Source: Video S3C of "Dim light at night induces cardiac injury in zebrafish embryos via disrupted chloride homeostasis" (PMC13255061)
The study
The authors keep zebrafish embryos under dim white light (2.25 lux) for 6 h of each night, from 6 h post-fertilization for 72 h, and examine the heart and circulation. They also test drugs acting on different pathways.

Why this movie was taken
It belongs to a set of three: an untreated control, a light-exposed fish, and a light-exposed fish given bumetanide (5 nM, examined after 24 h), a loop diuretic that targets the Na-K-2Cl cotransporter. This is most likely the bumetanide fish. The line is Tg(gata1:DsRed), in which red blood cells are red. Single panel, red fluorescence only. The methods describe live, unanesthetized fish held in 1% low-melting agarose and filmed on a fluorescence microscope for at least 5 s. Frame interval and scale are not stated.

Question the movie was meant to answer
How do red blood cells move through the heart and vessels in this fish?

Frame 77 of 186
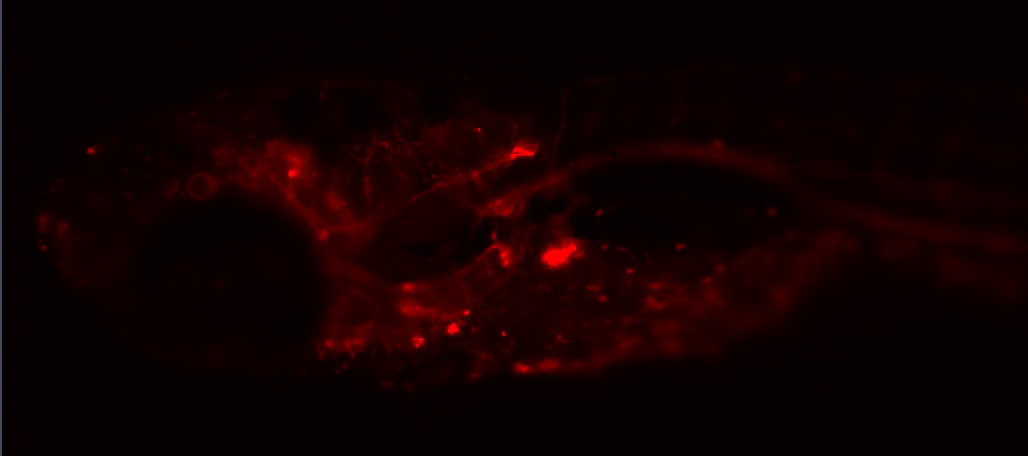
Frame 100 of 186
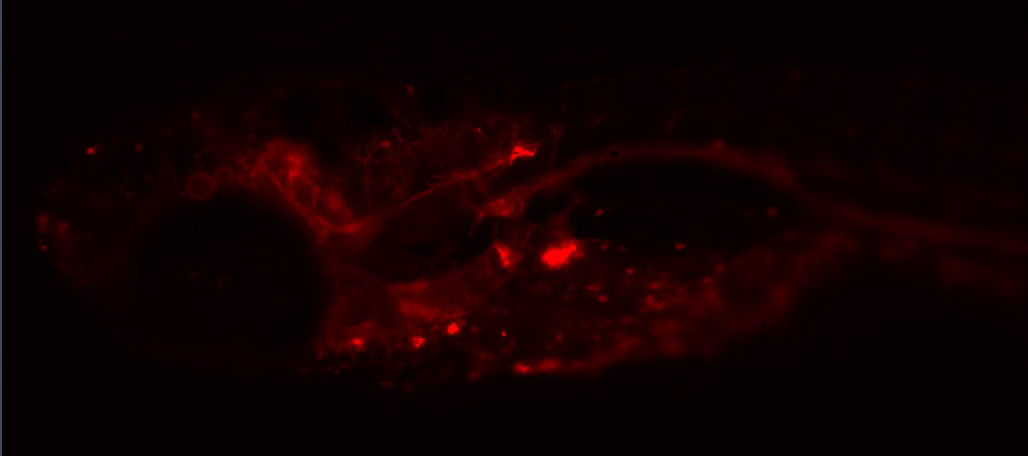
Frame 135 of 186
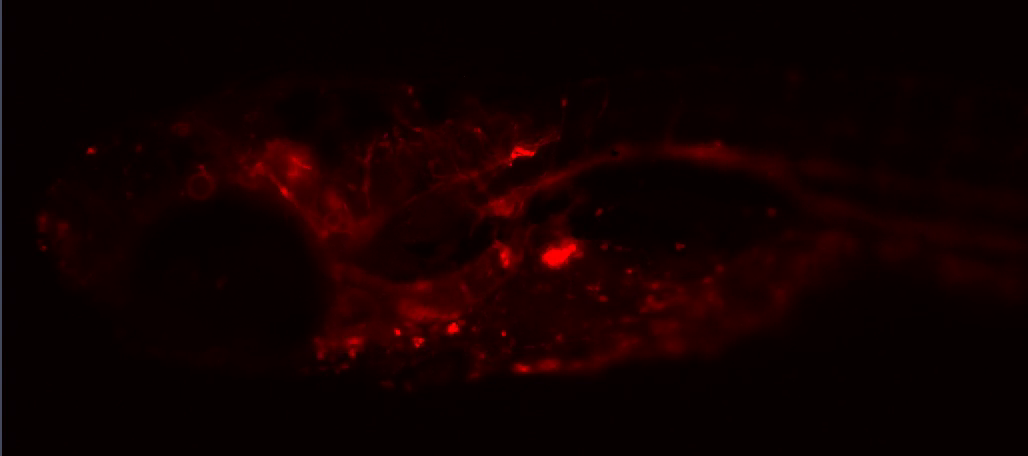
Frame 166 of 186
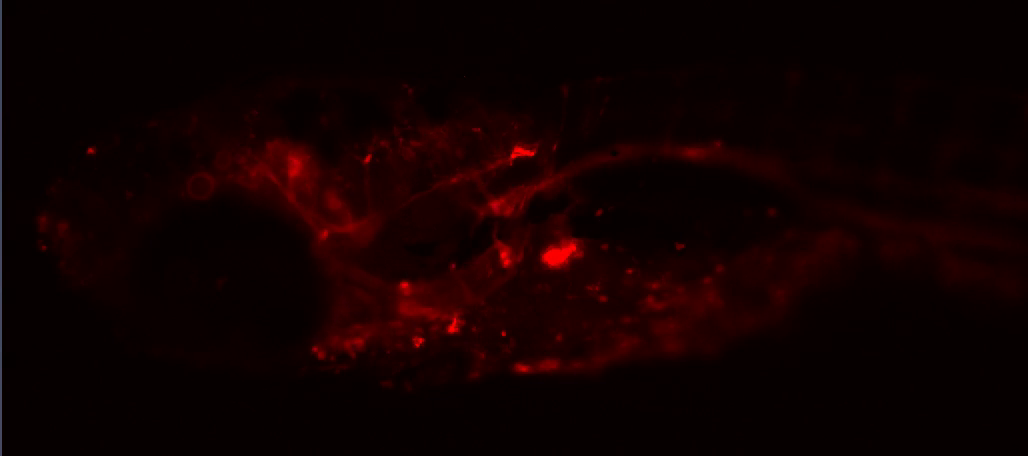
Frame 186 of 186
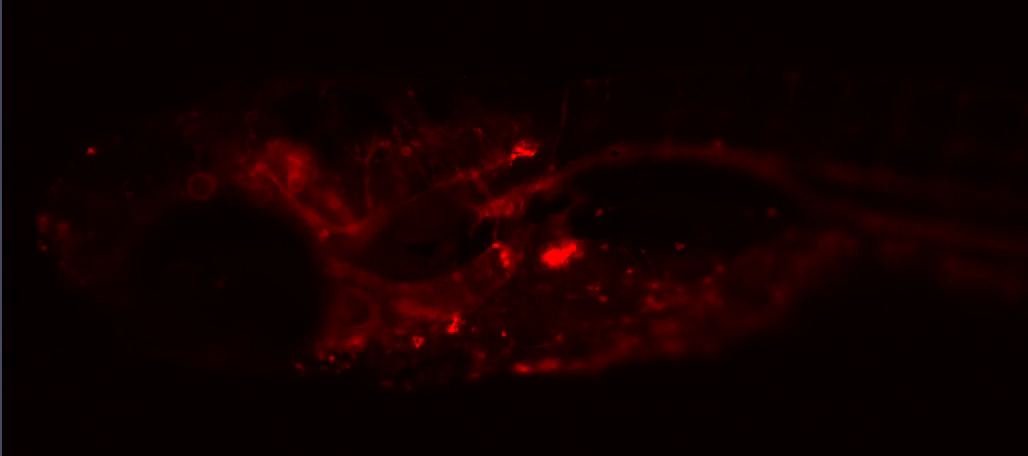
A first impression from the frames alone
A travelling red cell appears to stop and stay at a spot that was already stationary. A bright cell lies ahead of the heart at 135-138, is further tailward at 143, and reaches a point just ahead of the fixed spot at 149. From 154 the spot, compact until then, has an upward extension. It keeps that triangular shape in every sheet frame to 186, through about three beats. The simplest reading is that the cell docked and did not leave, which qualifies the summary's claim that no tracked cell stayed blocked. It also raises the chance that some fixed spots are held red cells. Known biology allows red cells to lodge in a narrow vessel, stick to endothelium or be taken up by a macrophage; which applies here is a guess. The cell could instead have left the focal plane while tissue shift changed the spot's outline.

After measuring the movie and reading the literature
The tracked red cell probably went past
A fixed bright spot beside one fish's heart changes shape and stays changed, but the blood cell thought to have docked there appears to turn up into the heart instead, so the cause of the change is not known.

A red cell that lodges beside the heart should do two things: its track should end at the site, and the site should gain about one cell's worth of light and keep it. The second test came out undecided; the first speaks against docking.

What is seen: in one spot of one fish, a compact bright object gains an upward extension, faint at frame 152, clear at 154 and present to 186, about three beats. Static tissue moves at most 0.12 pixel, and the change survives a compression refresh, so drift does not explain it.

The tracked cell reaches (435,313) at 150. The next detections in line are a streak at (437,304) at 152 and (430,291) at 154, up and away from the spot. A cell two beats earlier passed (427,320), (437,304) and (430,290) at 130, 131 and 134, and left the spot unchanged. These are the strongest signals at those places among 92 exposures. So 2 of 2 cells on this path turned upward. The links between exposures are inferred. A third cell, at 66-92, did go past the spot, pausing above it, so a route to the spot exists.

Light does not settle it. By the same rule, the paused third cell added 4,540 units to the upper half of the spot and 42 to the lower. The extension finally added 4,301 above, which is about one cell, but the lower half lost 1,852, for a net 2,449. How much of that loss is an older fading trend depends on the fit, from nearly all to almost none, and the core is clipped. A sharp fall below at 152 favours reshaping; the size of the gain above favours a new cell.

I put the tracked cell as the source at about 13%, an unseen cell at about 32%, and reshaping of an object already present at about 50%. The mechanism, whether adhesion, narrow vessel or macrophage, is untested; it needs other reporters and depth.

No lasting gain of this kind appeared in 0 of 5 other movies, by a screen that did detect this event. In mmc6, the presumed control, a fixed spot was released between frames 41 and 43, so at least one such hold occurs without the drug.

The paper plots caudal-vein flow and still hearts, not single-cell arrests, in everything I opened. The nearest opened paper, PMC8594921, reports red-cell clumps in the same reporter line in mutants. The docking claim should be dropped as stated; one unexplained shape change remains.

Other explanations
1) A different, unseen red cell lodged: onset within two exposures, one-cell upper gain and a strip that another cell used all fit; no incoming cell is seen, signal keeps growing to 171, and net gain is about half a paused cell. About 32%. 2) The tracked cell docked: timing fits, and a 21.5 px step cannot be ruled out; against it, the streaks at 152 and 154 would have to be another cell, and they repeat the earlier cell's path. About 13%. 3) Drift, focus or compression: neighbours shift at most 0.12 px and the change starts before and survives the f161 refresh; a purely local focus change is counted under reshaping. About 4%. 4) Active macrophage movement: looks too fast, but the frame interval is not stated. About 1%. Causes cannot be separated without endothelial and macrophage reporters or depth sections.

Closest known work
PMC8594921 (opened), the nearest: gata1:dsRed time-lapse shows red cells clumping in the caudal vein plexus of smarca5 mutants, and clots that migrate or break off under flow. Same reporter and general kind of event; differs in mutant, site and hours-long movies. PMC5054008 (opened, keyword search found no match): red-cell motion modelled in the caudal plexus. PMC10647121 (abstract only): stalled oxidised red cells on mouse brain endothelium. PMC6171960 (abstract only): macrophage uptake of red cells in zebrafish kidney. What is left as new is one unexplained shape change in one spot of one fish.

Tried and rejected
Tissue shift (at most 0.12 px). Compression refresh. Streaks as wall or valve motion every beat: not matched in other beats at (437,304), though (430,290) is also fairly bright at 174 and 80 (28.4, 28.1), so that second position alone is weaker evidence. Redistribution proved by light loss: withdrawn, since the result depends on trend window and clipping. My first comparison with cells of 4,200-8,400 used a different background rule; the same-rule comparison replaces it and is less favourable to reshaping. Positive control: the paused cell at 66-73 raises the upper half to about 6,000, then it returns to 2,498 at 75 and 848 at 90. mmc7 hit is fluctuating vessel flow by eye. mmc4: no hit and no compact spot gain visible in the summary image; changes near the heart there lie in moving blood. mmc6 spot holds to 41 and is gone by 43.

